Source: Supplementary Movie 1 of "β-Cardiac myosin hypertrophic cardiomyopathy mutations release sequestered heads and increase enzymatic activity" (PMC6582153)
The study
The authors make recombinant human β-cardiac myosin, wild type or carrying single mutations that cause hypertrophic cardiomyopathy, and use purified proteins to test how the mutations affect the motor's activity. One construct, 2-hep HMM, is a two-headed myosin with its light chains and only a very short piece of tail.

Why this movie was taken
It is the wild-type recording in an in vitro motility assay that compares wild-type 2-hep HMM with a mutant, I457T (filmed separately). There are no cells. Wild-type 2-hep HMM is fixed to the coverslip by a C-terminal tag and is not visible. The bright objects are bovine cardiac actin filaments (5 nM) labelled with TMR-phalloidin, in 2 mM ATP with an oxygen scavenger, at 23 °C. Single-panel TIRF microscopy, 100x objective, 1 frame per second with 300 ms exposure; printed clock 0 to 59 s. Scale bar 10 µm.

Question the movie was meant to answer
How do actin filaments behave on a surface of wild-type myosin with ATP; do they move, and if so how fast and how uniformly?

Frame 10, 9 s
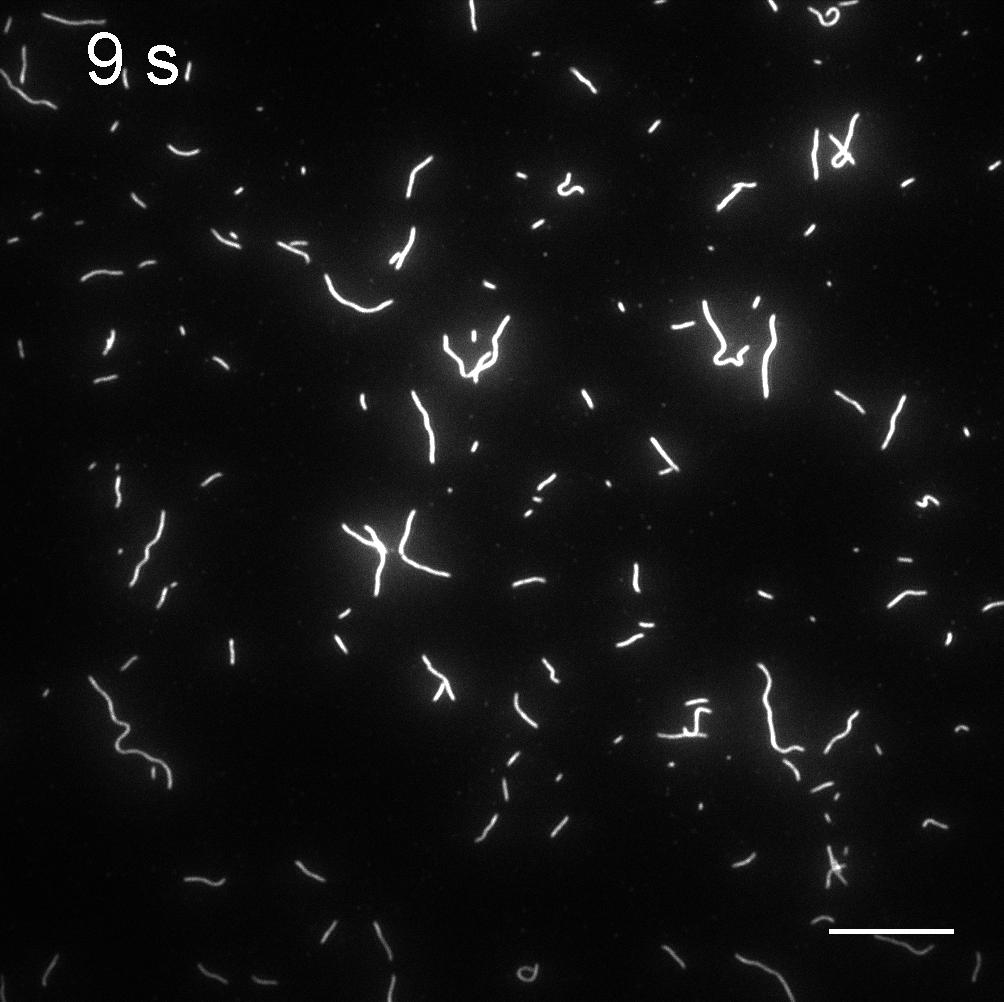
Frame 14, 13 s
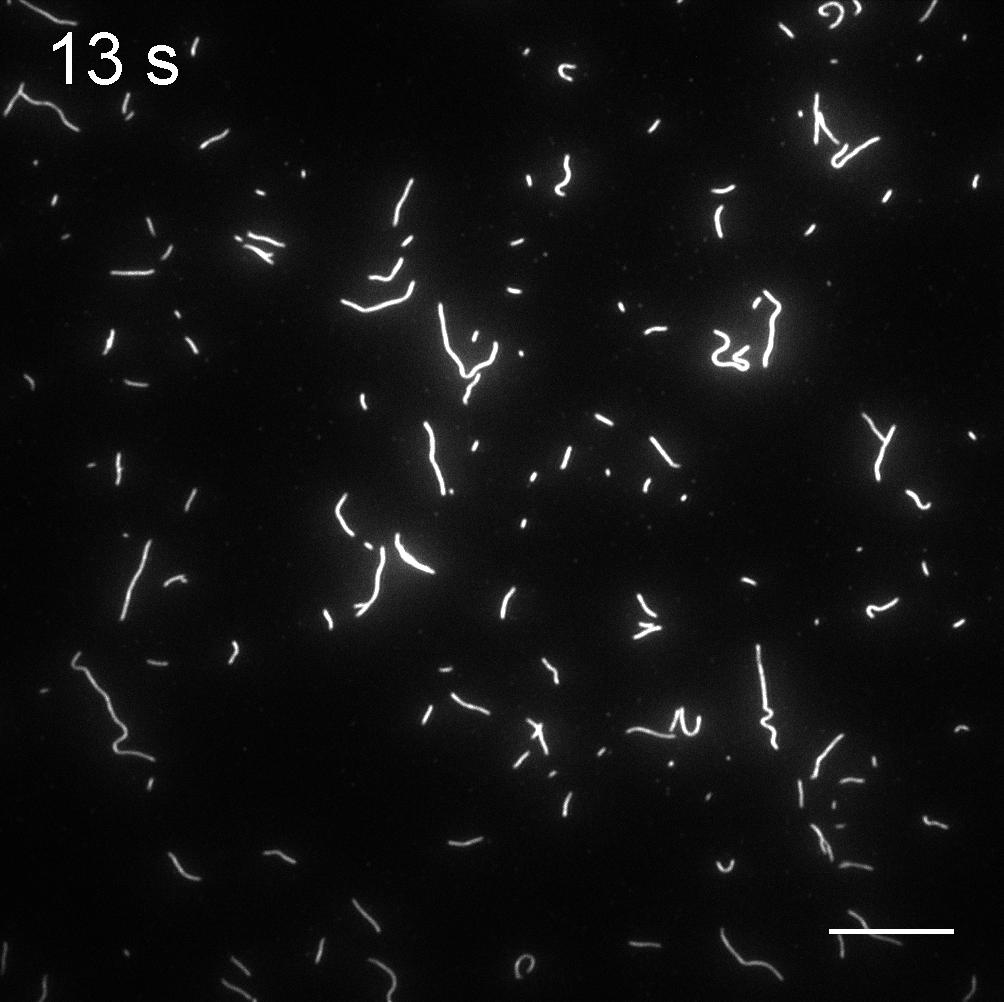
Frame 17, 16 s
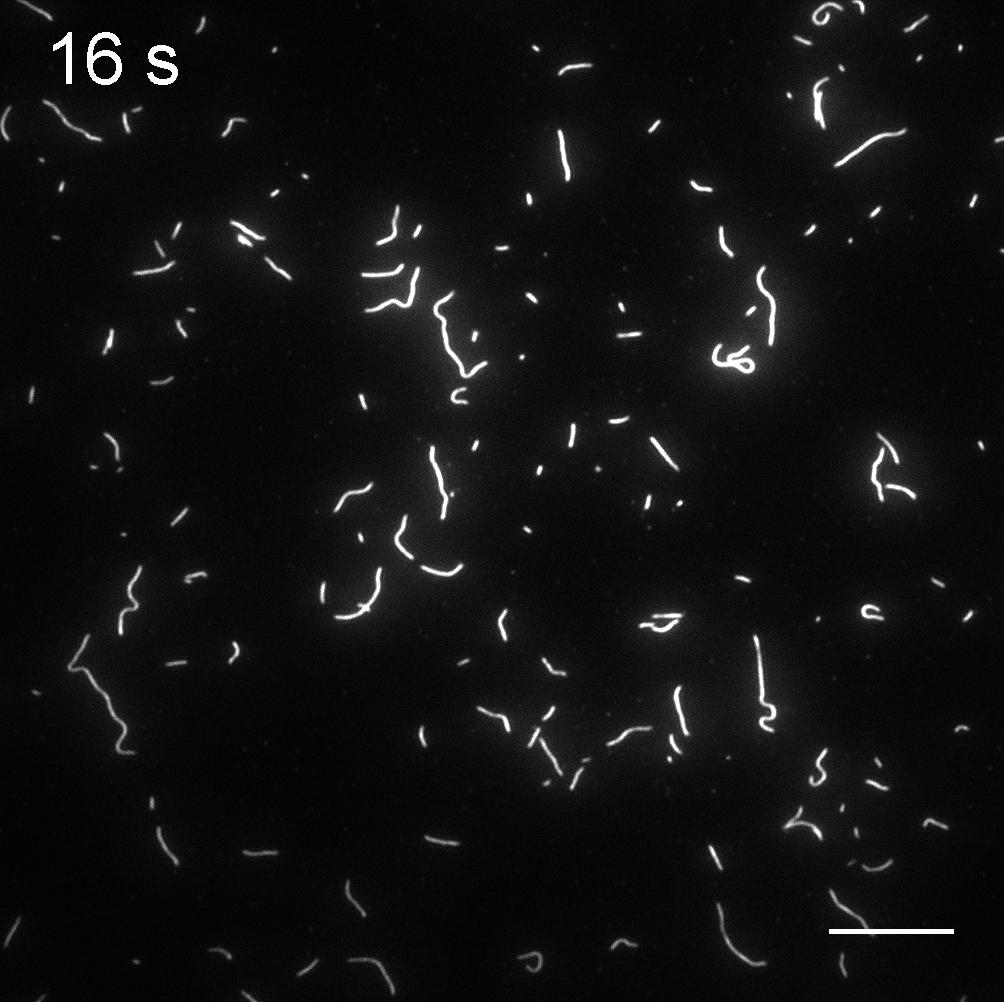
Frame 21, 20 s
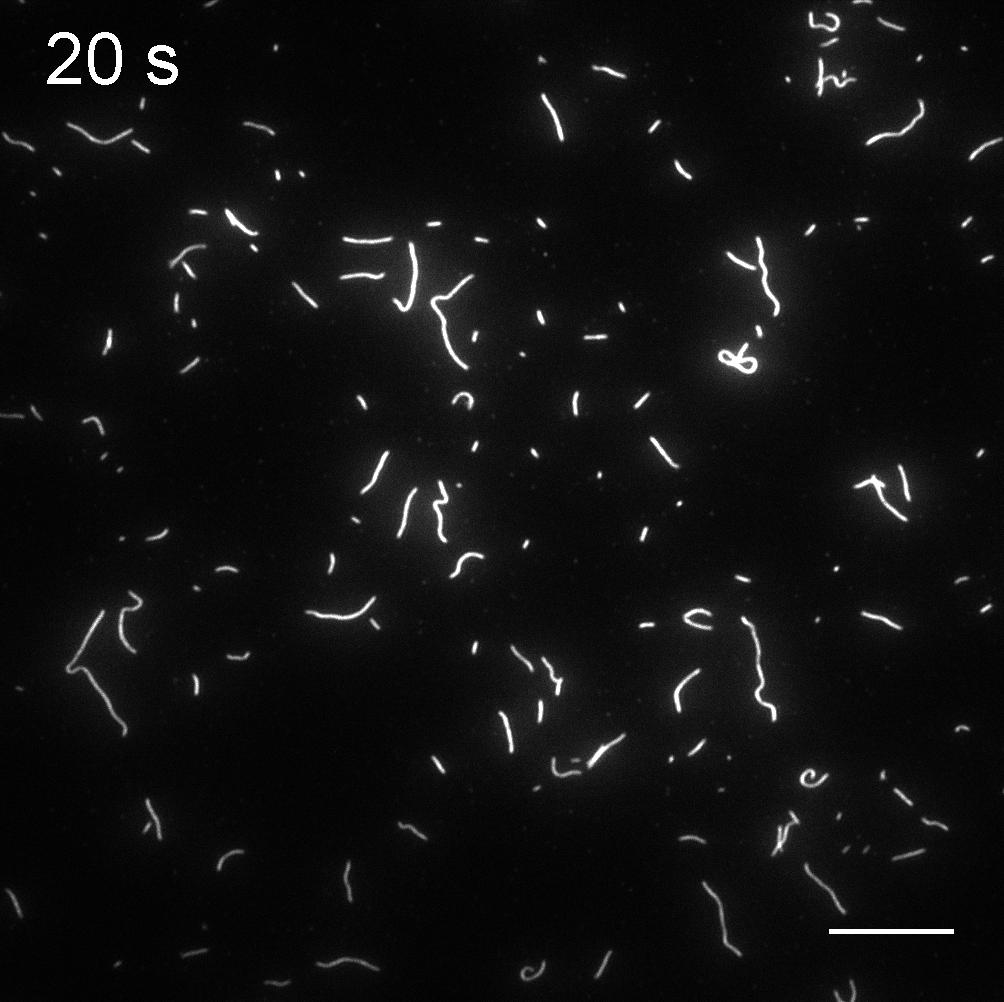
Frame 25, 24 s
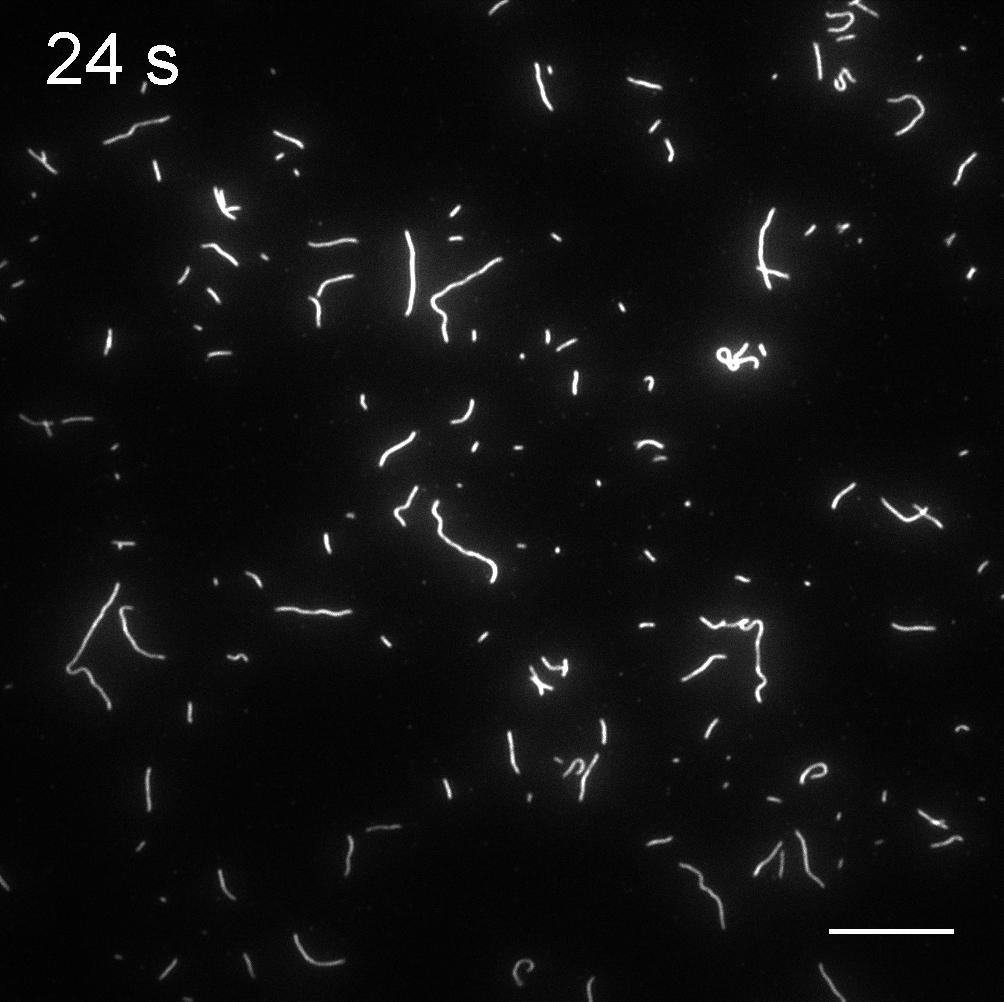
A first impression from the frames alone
Actin breaks in a straight, held filament but survives about 50 s of tight looping. Seen: the 3 µm filament glides toward its upper-left end until about 8 s, stays nearly straight and still to 21 s, then bends and loses a piece near its other end. Its fragments later move in a broadly similar direction, so the break is probably near the trailing end. The 8 µm filament stays in loops about as tight as the imaging resolves and shows no clear loss. Inference: tight bending alone does not explain breakage here. A rear hold would put the filament ahead of it under tension, while a front hold mostly compresses and buckles actin, so bending plus tension at an anchor may be the dangerous combination. A pre-existing weak or light-damaged site is the main alternative.

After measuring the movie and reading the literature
Actin held at its front breaks after buckling
A gliding actin filament that stuck for about 15 seconds and then snapped was held towards its front, not its rear, so this movie does not show that rear-held tension is more dangerous to actin than front-held looping.

The first reader contrasted two actin filaments on wild-type cardiac myosin: one that stayed straight and stuck, then broke, and one that coiled tightly and survived. They proposed that the first was rear-held and under tension, the second front-held and only compressed.

What could not be tested: no rear-held filament was identified in either movie, so whether rear-held tension is especially dangerous stays open. Light dose was not varied.

The break is real. The filament glides up-left, stops in frames 7-22, buckles in frame 23, necks in frame 24 and is two pieces in frame 25. Brightness is conserved at the split (51.5k, then 50.3k), though it drops to 42.8k a frame later. The lost piece is the trailing end, about 1 µm.

The inferred hold is contradicted. During the stall the front tip is fixed to 0.14 px (about 11 nm) while the rear swings by up to 1.2 px SD. In frame 23 the front is still in place and the bend appears behind it. Against a hold at the tip alone, the filament stayed straight for about 13 s; the hold may have extended along the front part. The coiled filament's leading tip is also fixed while it coils. Its survival has a caveat: an unexplained 18% late brightness loss.

In the I457T movie a front-held filament bends for about 52 s and then breaks, leaving a 1.4 µm stub while a 4.6 µm piece glides away, anchor-side end first. The pieces sum to somewhat more than the whole (brightness 708 against 577-658), so this event is less secure. Another pinned filament survives about 40 s.

Overall, 2 of 2 accepted breaks were front-held. Of 5 front-held filaments examined, 2 broke, 2 showed no break and 1 is ambiguous. Front-held looping can therefore break actin, which is what the reader said would refute the idea. Why one breaks and another does not is untested. The wild-type neck is off the sharpest frame-23 bend, in a rear quarter already dim, so a weak site or light damage may contribute.

The source paper uses the movies for speed; I found no mention of breakage. That actin breaks at sharp turns in this assay is already stated (PMC7948409), leading-tip pinning and breaking is quantified for microtubules (PMC9719553), and compression-buckling breakage is modelled for actin (PMC3545444). The phenomenon is ordinary.

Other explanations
1. Rear hold with tension (the reader's reading). For: straight for about 13 s; break nearer the rear. Against: rear swings, front fixed, buckling before the break. About 5% for this filament. As a general idea it is untested.

2. Pre-existing weak, annealed or poorly labelled site as a contributor. For: the lost piece matches the already dim rear quarter and the neck is off the sharpest bend. Against: dimming could be the free tail leaving the TIRF field. About 40%, compatible with bending.

3. Light damage as a contributor. For: field brightness falls about 33%. Against: the loop in the same bright area shows no break. Not tested; about 25%.

4. Contact with the short filament crossing the rear in frames 7-10. Against: it had left about 13 s earlier. About 5%.

5. Two overlapping filaments separating. Against: one smooth contour in frames 3-6 before the crossing, brightness 60k falling gradually to 51k by f22 and conserved at the split. About 5%. For the I457T event this rival is a little stronger (about 15%) because the pieces sum to more than the whole.

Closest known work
Nearest: PMC7948409 (opened, passages). Actin on HMM fragments by motor forces without severing protein; it states that literature data suggest actin resists extension but not shear from bending, and that filaments in standard motility assays usually break at sharp turns. Same polymer, motor class and assay; front or rear hold is not scored in the passages read.

PMC9719553 (opened, passages): kinesin-driven microtubules; over 95% of breaks follow pinning of the leading tip and strong bending, and high curvature without pinning rarely breaks. Same geometry; different polymer and motor. It quotes actin tensile strength 440±120 pN and a knotted actin breaking diameter of 0.36±0.1 µm.

PMC3545444 (opened, passages): myofilaments compress, buckle and break actin; uses a critical radius of 0.18 µm. Same compress-buckle-break idea; different geometry.

PMC10111394 (opened, passages): review; actin bends greatly without breaking.

PMC12056559 (abstract only): simulated pinned filaments in gliding assays.

Left as new: only two cardiac-myosin examples, no new principle.

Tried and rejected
Automatic split detection (103 and 53 candidates) was dominated by uncrossings; a track-history filter left 63 and 20, still mostly crossings. I viewed all movie-1 candidates except the last few not drawn, and most of movie 2 (36 of 53), by eye. The filter itself missed the separation of I457T frame 52-53 and flagged it only at frame 55, so the census can miss breaks and gives no rate. Rejected after zooming: 551,380 frame 32 (two merged filaments); 597,71 frame 57 (short filament overrun); 902,698 in movie 2 (separate short filament overrun). The dot at the WT lower-left loop, frame 42, may be a landing or a fragment: left ambiguous. Gaps in the pinned I457T filament at frames 14 and 27 are closed again by frames 16 and 28, probably blur or lift-off; only the lasting separation was counted. Brightness was too weak to exclude a small loss from the loop. No drift or repeated frames.

